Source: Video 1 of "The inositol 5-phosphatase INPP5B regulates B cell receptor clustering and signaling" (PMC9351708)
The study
The authors ask whether INPP5B, an enzyme that removes a phosphate from the membrane lipid PI(4,5)P2, has a role in the response of B cells to antigen. They use the chicken B cell line DT40, with both copies of INPP5B carrying an auxin degron tag, so that adding auxin makes the cells degrade the protein.

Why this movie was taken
It compares cells with INPP5B (left, "Vehicle") and cells depleted of it (right, "Auxin") after stimulation with soluble antibody. Texas Red-conjugated anti-IgM both stimulates and labels the B cell receptor (BCR). Cells on poly-L-lysine-coated glass were labelled on ice, washed, and given prewarmed medium immediately before imaging by live spinning disc confocal microscopy at 39.5-41°C. Ten sections 0.6 µm apart were taken per time point; whether a projection or a single plane is shown is not stated. The one signal appears in false colour, apparently from dark blue (low) to red and white (high). The printed clock runs from 00:00 to 09:54, probably min:s. Scale bar 10 µm.

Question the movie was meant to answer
Where is the labelled BCR over time after stimulation, and does this differ between vehicle- and auxin-treated cells?

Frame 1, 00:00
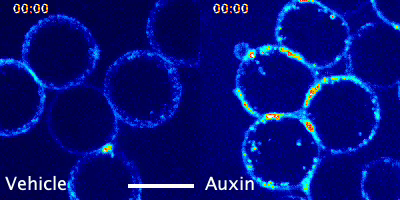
These DT40 B cells carry IgM receptors, which the labelled anti-IgM both marks and crosslinks. In B cells generally, crosslinked receptors gather into clusters, signal through Syk and PLCγ2, rearrange cortical actin, and are internalised, largely by clathrin-mediated endocytosis. PI(4,5)P2 serves several of these steps: it is PLCγ2's substrate, anchors actin regulators and recruits clathrin adaptors. INPP5B removes its 5-phosphate, leaving PI4P, so its loss could alter signalling, clustering or uptake. The experiment asks which way the receptor goes when that enzyme is missing.

At time zero, just after warming, the receptor is still mostly at the plasma membrane in both groups, as expected when cold has blocked endocytosis: the label rings the cells and their interiors are largely dark. Vehicle cells hold it as a fine-grained, fairly even rim, with one concentrated patch where two cells meet. Auxin-treated cells already show a patchier, generally brighter rim, strongest along several cell contacts, plus a few puncta inside the outline. Two apposed membranes, or antibody bridging neighbours, could add to the contact signal, but its uneven patches also suggest clustering. The puncta may be early endosomes or clusters on membrane above or below. Labelling or surface IgM may differ between the groups, so brightness alone does not show an INPP5B effect.

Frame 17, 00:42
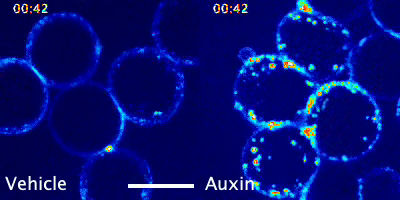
In the auxin-treated cells, bound receptor is gathering into discrete clusters, and some of it now seems to be leaving the cell edge. Within about 30 s their continuous bright rims have become beaded, and many more puncta lie just inside. On the cell bearing the small bleb, one bright cluster on the rim sinks step by step until it sits separately beneath it. That favours endocytosis for at least some puncta, although one label cannot exclude membrane folds or clusters moving over the surface. Much receptor remains at the edge, especially at contacts.

Vehicle cells mostly keep their fine-grained rim. Their bright contact patch has become more compact, and one cell shows a small spot just inside its edge.

INPP5B is therefore evidently not needed for local clustering. Retained PI(4,5)P2 might favour clathrin-coat assembly, but the more heavily labelled auxin cells could also simply be more strongly crosslinked.

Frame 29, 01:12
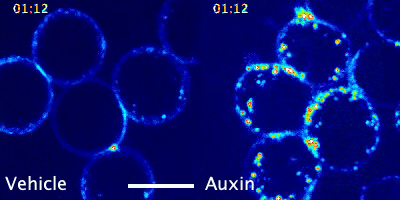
In the auxin-treated cells, receptor continues to condense into fewer, more discrete clusters. Along the upper edge of the cell that bore the bleb, the rim resolves into separate beads. The bright cluster at its contact with the cell below weakens stepwise, so contact-held receptor is not all fixed: it may be dispersing, entering a cell or moving out of focus. The accumulation where three cells meet persists, perhaps held by antibody bridging neighbours.

Puncta inside the outline change position within seconds, and a large one appears in the bleb-bearing cell only at the end. Such mobility fits endosomes carried along the cytoskeleton, but surface clusters moving into focus would look similar, so puncta counts do not yet measure uptake.

One vehicle cell now carries several small puncta at and just inside its edge, while its neighbours largely keep fine-grained rims. Cells with INPP5B can therefore begin this reorganisation too, though so far with smaller, dimmer puncta; their weaker labelling could contribute to that difference.

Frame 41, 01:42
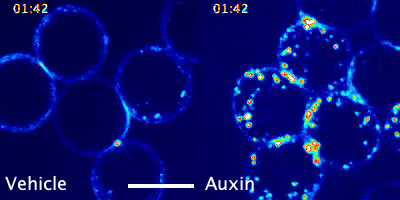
Depleted cells are moving clustered receptor off the free membrane and into puncta beneath it. Around the top of the right-hand cell in the contacting group, the nearly continuous receptor arc breaks into separate spots, some just inside a fainter rim. The bleb-bearing cell's beaded upper edge also thins after about 01:24, as a bright punctum settles below it and others line up inside its far side. Rim loss paired with inner gain strengthens the case for endocytosis, though surface clusters above or below the plane remain possible.

Contacts release receptor more slowly. The three-cell accumulation stays bright, and a bead bulging from another contact never clearly detaches, consistent with antibody bridging or trapping between membranes.

In vehicle cells, the one with puncta now holds several distinctly inside its edge, while most neighbours keep even rims. In other cells the close relative OCRL helps endocytic vesicles shed clathrin coats, but INPP5B binds neither clathrin nor AP-2 and is not found at coated pits (PMC4358339). Its loss therefore need not block vesicle formation, which fits the depleted cells' puncta if they are endosomes; coats are not visible here.

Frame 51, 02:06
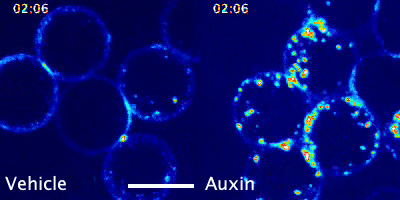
In INPP5B-depleted cells, receptor is now leaving a contact as well as free membrane. Where the uppermost clustered cell meets its left neighbour, the elongated patch shortens while a punctum appears on the upper cell's side at 01:48, brightens and stands clear by 02:00; at 02:06 a string of puncta leads inward. This suggests uptake by the upper cell, so bridging does not hold all contact receptor, although the three-cell accumulation persists.

That cell's puncta crowd to one side, probably where cytoplasm is thickest beside a large nucleus; endosomes gathering there or a developing surface cap could both look like this. In the bleb-bearing cell, the inner row reduces to one close pair that drifts inward and dims, consistent with endosomes merging or leaving focus.

The punctate vehicle cell moves one spot from near its edge well into its interior, so INPP5B-containing cells probably internalise receptor too. Most of its neighbours still hold their rims.

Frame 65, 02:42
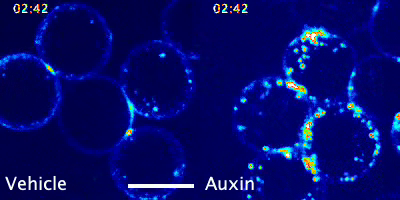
In the uppermost INPP5B-depleted cell, receptor now concentrates at two places. One is the outer pole, where scattered clusters tighten into a dense crescent and the small projection above it disappears; the other is the contact with its left neighbour. The puncta between them thin out. Crosslinked receptor swept over the surface by cortical actin would form such a cap, as known from other B cells; endosomes gathering beneath the pole could look similar.

The patch at this contact shortened earlier but re-extends along the boundary from about 02:18, so my reading of net receptor loss there by uptake was too confident: clusters may shuttle along the surface. The left neighbour's inner puncta fade, some abruptly after 02:24, when a small focus shift could mimic loss. The three-cell accumulation persists.

INPP5B-containing cells have begun a slow flow of surface receptor. On the uppermost one, fine clusters on both sides of its left contact drift toward that contact at roughly 0.5 µm/min, the patch there brightens, and the far rim dims. Convergence from both sides fits cortical flow and is hard to explain by rotation. The punctate cell now holds about five inner spots, whereas the uppermost shows only one, small and dim.

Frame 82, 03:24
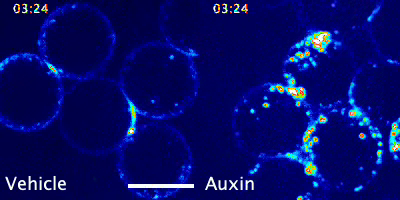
In the INPP5B-depleted cells, receptor is leaving free membrane and collecting at contacts and at one pole. The left neighbour shows this best: its free rim has lost roughly 40% of its starting label, and bright beads approach the shared contact from about 02:54. The uppermost cell tightens its polar crescent into a compact mass while its opposite rim is nearly bare. Both fit cortical flow gathering surface clusters, or endosomes collecting beneath the membrane.

Contact-held receptor fluctuates. On the right-hand cell's contact with its left neighbour, a bead bulges from the patch by 03:00 and stands just beside it at 03:24, too close to the membrane to show uptake. The three-cell accumulation loses the bright cluster on its left arm between 03:12 and 03:24, by redistribution or focus.

In INPP5B-containing cells the contact patches strengthen while free rims thin. The uppermost cell's rim holds about 60% of its starting label, now in coarser clusters concentrated on the flank beside its contact, so the flow toward contacts continues. The punctate cell has fewer, dimmer inner spots.

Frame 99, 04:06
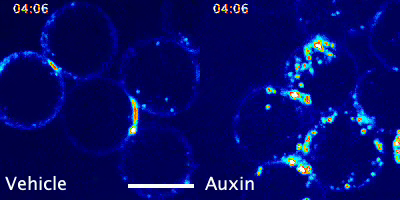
In the INPP5B-depleted cells, clustered receptor is still gathering into fewer, larger foci. Along the right-hand cell's outer edge, many fine beads give way to separate clusters, including a large elongated one, with bare membrane between them. Cluster fusion by actin-driven flow or continued crosslinking would do this, with some uptake possible. One bright punctum stays well inside this cell from 03:24 to 03:54, favouring an endosome; by 04:06 the nearest match lies closer to the edge.

The uppermost cell's compact polar mass opens into a hooked row of puncta reaching inward, as expected if a cap is feeding endosomes, although tilted membrane could look similar. The three-cell accumulation's left arm brightens again, so this contact is not steadily losing receptor.

In INPP5B-containing cells, receptor continues to drain from free membrane toward contacts. The larger contact patch brightens into a continuous bar. The uppermost cell's free rim is down to about half its starting label, and a cluster on its flank creeps toward the contact at about 0.7 µm/min. The punctate cell gathers several small spots inside its lower edge.

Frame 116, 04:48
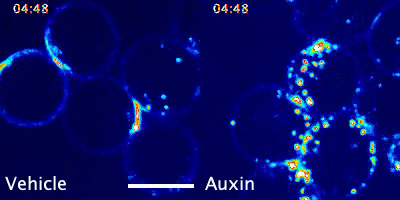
INPP5B-containing cells are now polarising their receptor as the earlier slow flow speeds up. The uppermost one sweeps the grainy label on its flank into a smooth, brighter crescent running into its contact; a cluster that crept at under 1 µm/min now moves at about 2 µm/min, and the far rim is faint. Its neighbour builds a bright patch on its free side. This resembles early capping by cortical flow, and the approach from both sides of the contact argues against cell rotation. The punctate cell has lost most of its free rim and its internal spots brighten; a spur joins the contact bar to one of them, possibly local uptake.

In the depleted cells, the right-hand cell's contact patch breaks into separate puncta by 04:30, several lasting on its inner side to 04:48. Here endocytosis gains support, though folded membrane could look similar. The uppermost cell's hooked row redistributes along its flank while its polar mass compacts again. Many of these puncta lie up to about 3 µm inside a faint outline, crowded beside a dark round area that is probably the nucleus, which favours endosomes over surface clusters. A puncta-rich neighbour briefly abuts the right-hand cell, then withdraws, without clear receptor transfer.

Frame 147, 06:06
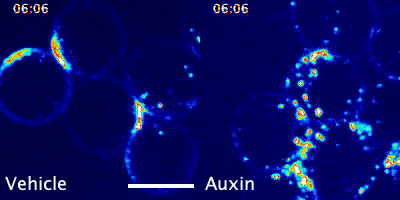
INPP5B-containing cells are now capping: receptor spread around the membrane is collecting into smooth, dense crescents. The uppermost cell's crescent shortens and brightens at its contact while its remaining rim nearly fades. Its neighbour's free-side cap strengthens steadily from about 05:24 as its opposite rim dims. The cell below the contact bar builds a labelled arc running into the bar. Uptake runs alongside in one cell: the right-hand one carries four to seven puncta well inside, moving above its contact.

Depleted cells also polarise, but as separate clusters. The left neighbour's free rim is nearly bare apart from a few beads, its receptor held at its two contacts. On the right-hand cell's outer edge, one bead travels toward the upper contact patch, then dims; most of that edge empties without a matching inner gain, suggesting surface flow or focus loss more than uptake. The uppermost cell tightens its polar mass into an arc but keeps many puncta along its flank.

In other B cells, persistently active ezrin keeps an actin fence that restricts receptor movement (PMC5562439). PI(4,5)P2 is known to activate ezrin and restrain cofilin, so INPP5B could loosen the cortex enough for clusters to merge; its loss might leave them swept together but unmerged. Heavier crosslinking remains an alternative.

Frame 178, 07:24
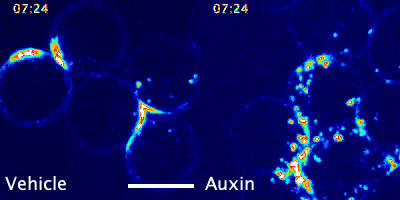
INPP5B-containing cells complete smooth caps with little receptor inside most of them, so they concentrate it at the surface faster than they visibly internalise it. The right-hand cell is the exception and keeps several bright puncta inside, beside its contact. The cap on the uppermost cell's neighbour brightens, thickens and shifts toward that cell's crescent. The contact bar gains a second arm along the adjoining boundary by 06:54, making a continuous fork that the lower cell's arc feeds. This smooth gathering fits cortical flow plus trapping at contacts.

Depleted cells keep their receptor in separate, mobile packets. In the uppermost cell, a bright punctum near the left contact at 06:06 crosses about 3 µm of interior within 12 s, most of it in one 6 s step (about 0.45 µm/s), nears the opposite edge by 06:42, moves back inward, then returns. It skirts the dark, probably nuclear area rather than crossing it. Such fast, reversible travel suggests a motor-carried endosome, although a cluster on overlying membrane could mimic it. Beneath this cell's lower contact, a row of puncta lines up by 07:12, then two probably merge into a larger one. The polar mass splits again, so this cell remains only partly capped despite evidently continuing receptor transport.

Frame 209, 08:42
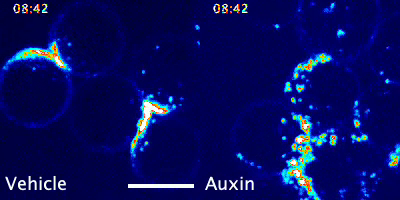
INPP5B-containing cells now draw neighbouring caps together at their contacts. The left-hand cell's free-side cap stretches toward the uppermost cell's crescent from about 08:12 and meets it by 08:24, making one band that spans the junction. Cortical flow plus trapping by antibody bridging would do this, though cell rotation could contribute. From about 08:24 to 08:36 small puncta also appear inside both upper cells, just beneath this joined band, where interiors had been almost empty. The forked contact thickens and brightens, and a few puncta persist just inside the lower cell from 08:12. Uptake is therefore probably starting from the concentrated receptor in cells that had shown little, but it remains a small fraction.

Depleted cells keep remodelling packets without gathering them into one cap. The uppermost cell's polar arc separates further from its left-contact clusters as the flank between them empties. Its long-lived inner punctum near the right contact holds position until 08:24, then leaves view. The large punctum below its lower contact resolves into two by 08:00, then regroups, so the merger I inferred was probably not stable fusion.

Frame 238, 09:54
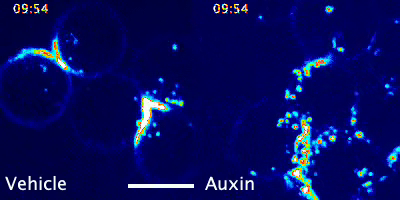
INPP5B-containing cells finish with most receptor concentrated in a few dense, continuous surface bands. The forked contact thickens and saturates to nearly 10 µm². At the upper junction, the band lengthens along both sides of the uppermost cell's contact, while the left cell's cap draws in slightly toward it. Small puncta persist around the fork and inside both upper cells, so uptake there probably follows capping, though the right-hand cell held puncta well before it.

Depleted cells still carry receptor as separate packets. Beads along the left contact sort into a column, more puncta stand on the left neighbour's side, and beads at the right junction draw into one lasting punctum. In the lower cell, large puncta appear well inside by 09:06 and regroup through 09:54, fitting endosomes, although surface clusters entering focus remain possible.

The uppermost depleted cell's polar arc becomes smoother, and the left neighbour's free rim is as bare as that of capped INPP5B-containing cells. INPP5B loss therefore spares clustering, movement and, in some cells, polarisation; what apparently fails is the merging of clusters into one continuous cap. Unequal labelling and the few cells shown limit that conclusion.

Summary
Anti-IgM crosslinks the BCR, and the cell can then cluster it, sweep it over the surface by cortical actin flow, trap it at contacts or internalise it. At 00:00 both groups hold most receptor at the plasma membrane. In INPP5B-containing cells, rims coarsen and thin gradually: fine clusters converge on contacts at about 0.5 µm/min by 02:42, then faster from about 04:12, giving smooth crescents by 06:06. By 09:54 receptor lies in a few dense bands, with small puncta beneath them and faint membrane elsewhere.

INPP5B-depleted cells start patchier and brighter, and break into beads by 00:42. By 01:42 puncta lie inside the outline, some probably endosomes. Free membrane also empties, nearly completely in the left-hand cell, but receptor stays in mobile packets that line contacts and form a partial polar arc. PI(4,5)P2 is known to activate ezrin and restrain cofilin, so INPP5B probably loosens the cortex enough for small clusters to merge. In other B cells, depleting cofilin likewise spares microclusters but impairs their central gathering (PMC8076898). Neither actin nor PI(4,5)P2 is visible here; in the study's LifeAct films on antibody-coated glass, F-actin signal falls after about 2 min with INPP5B and stays high without it.

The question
With INPP5B, receptor moves from an even rim (00:00) through a fading, contact-directed rim (04:06) to smooth crescents (06:06) and dense contact bands (09:54). Brightly labelled patches rise from about 4% to 55% of displayed signal, ending as fewer than ten, the largest near 10 µm². Without INPP5B, receptor becomes separate clusters at the edge and inside the outline (01:42, 03:24); it polarises to varying degrees but remains fragmented, in 30-40 bright patches (06:06, 09:54). The distributions clearly differ in these fields, consistent with INPP5B promoting cluster merging into a cap rather than initial clustering.

The movie answers the question partly. It shows few cells, labelling may be unequal from the start, and display saturation limits the numbers. Inner puncta could be endosomes or clusters above or below the plane, though several sit up to 3 µm inside a visible outline, which favours endosomes. It cannot establish an uptake difference or the mechanism.

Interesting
1. Caps form at, or extend toward, cell contacts (06:06, 09:54), and in one cell clusters approach from both sides. Antibody may bridge neighbours and trap flowing receptor. The association is clear; the cause is uncertain. Test isolated cells, or Fab labelling followed by controlled crosslinking.

2. Clearing receptor from free membrane and merging it may be separable. The left-hand depleted cell bares its free rim as fully as capped INPP5B-containing cells (09:54), yet its receptor stays beaded. I am moderately sure, since heavier labelling could make firmer clusters. Match surface IgM and label, rescue with wild-type or catalytically dead INPP5B, and image actin.

3. INPP5B-containing cells vary: the right-hand one forms early puncta (01:42), keeps several inside throughout and loses most of its free rim by about 04:48, while the upper two cap first and gain lasting puncta only after about 08:24. The weakly labelled central cell's share of its contacts cannot be separated from its neighbours'. Receptor density may influence each cell's path. I have low confidence from so few cells. Measure surface IgM per cell against cap formation, and use acid stripping or a pH-sensitive label to separate surface from internal receptor.

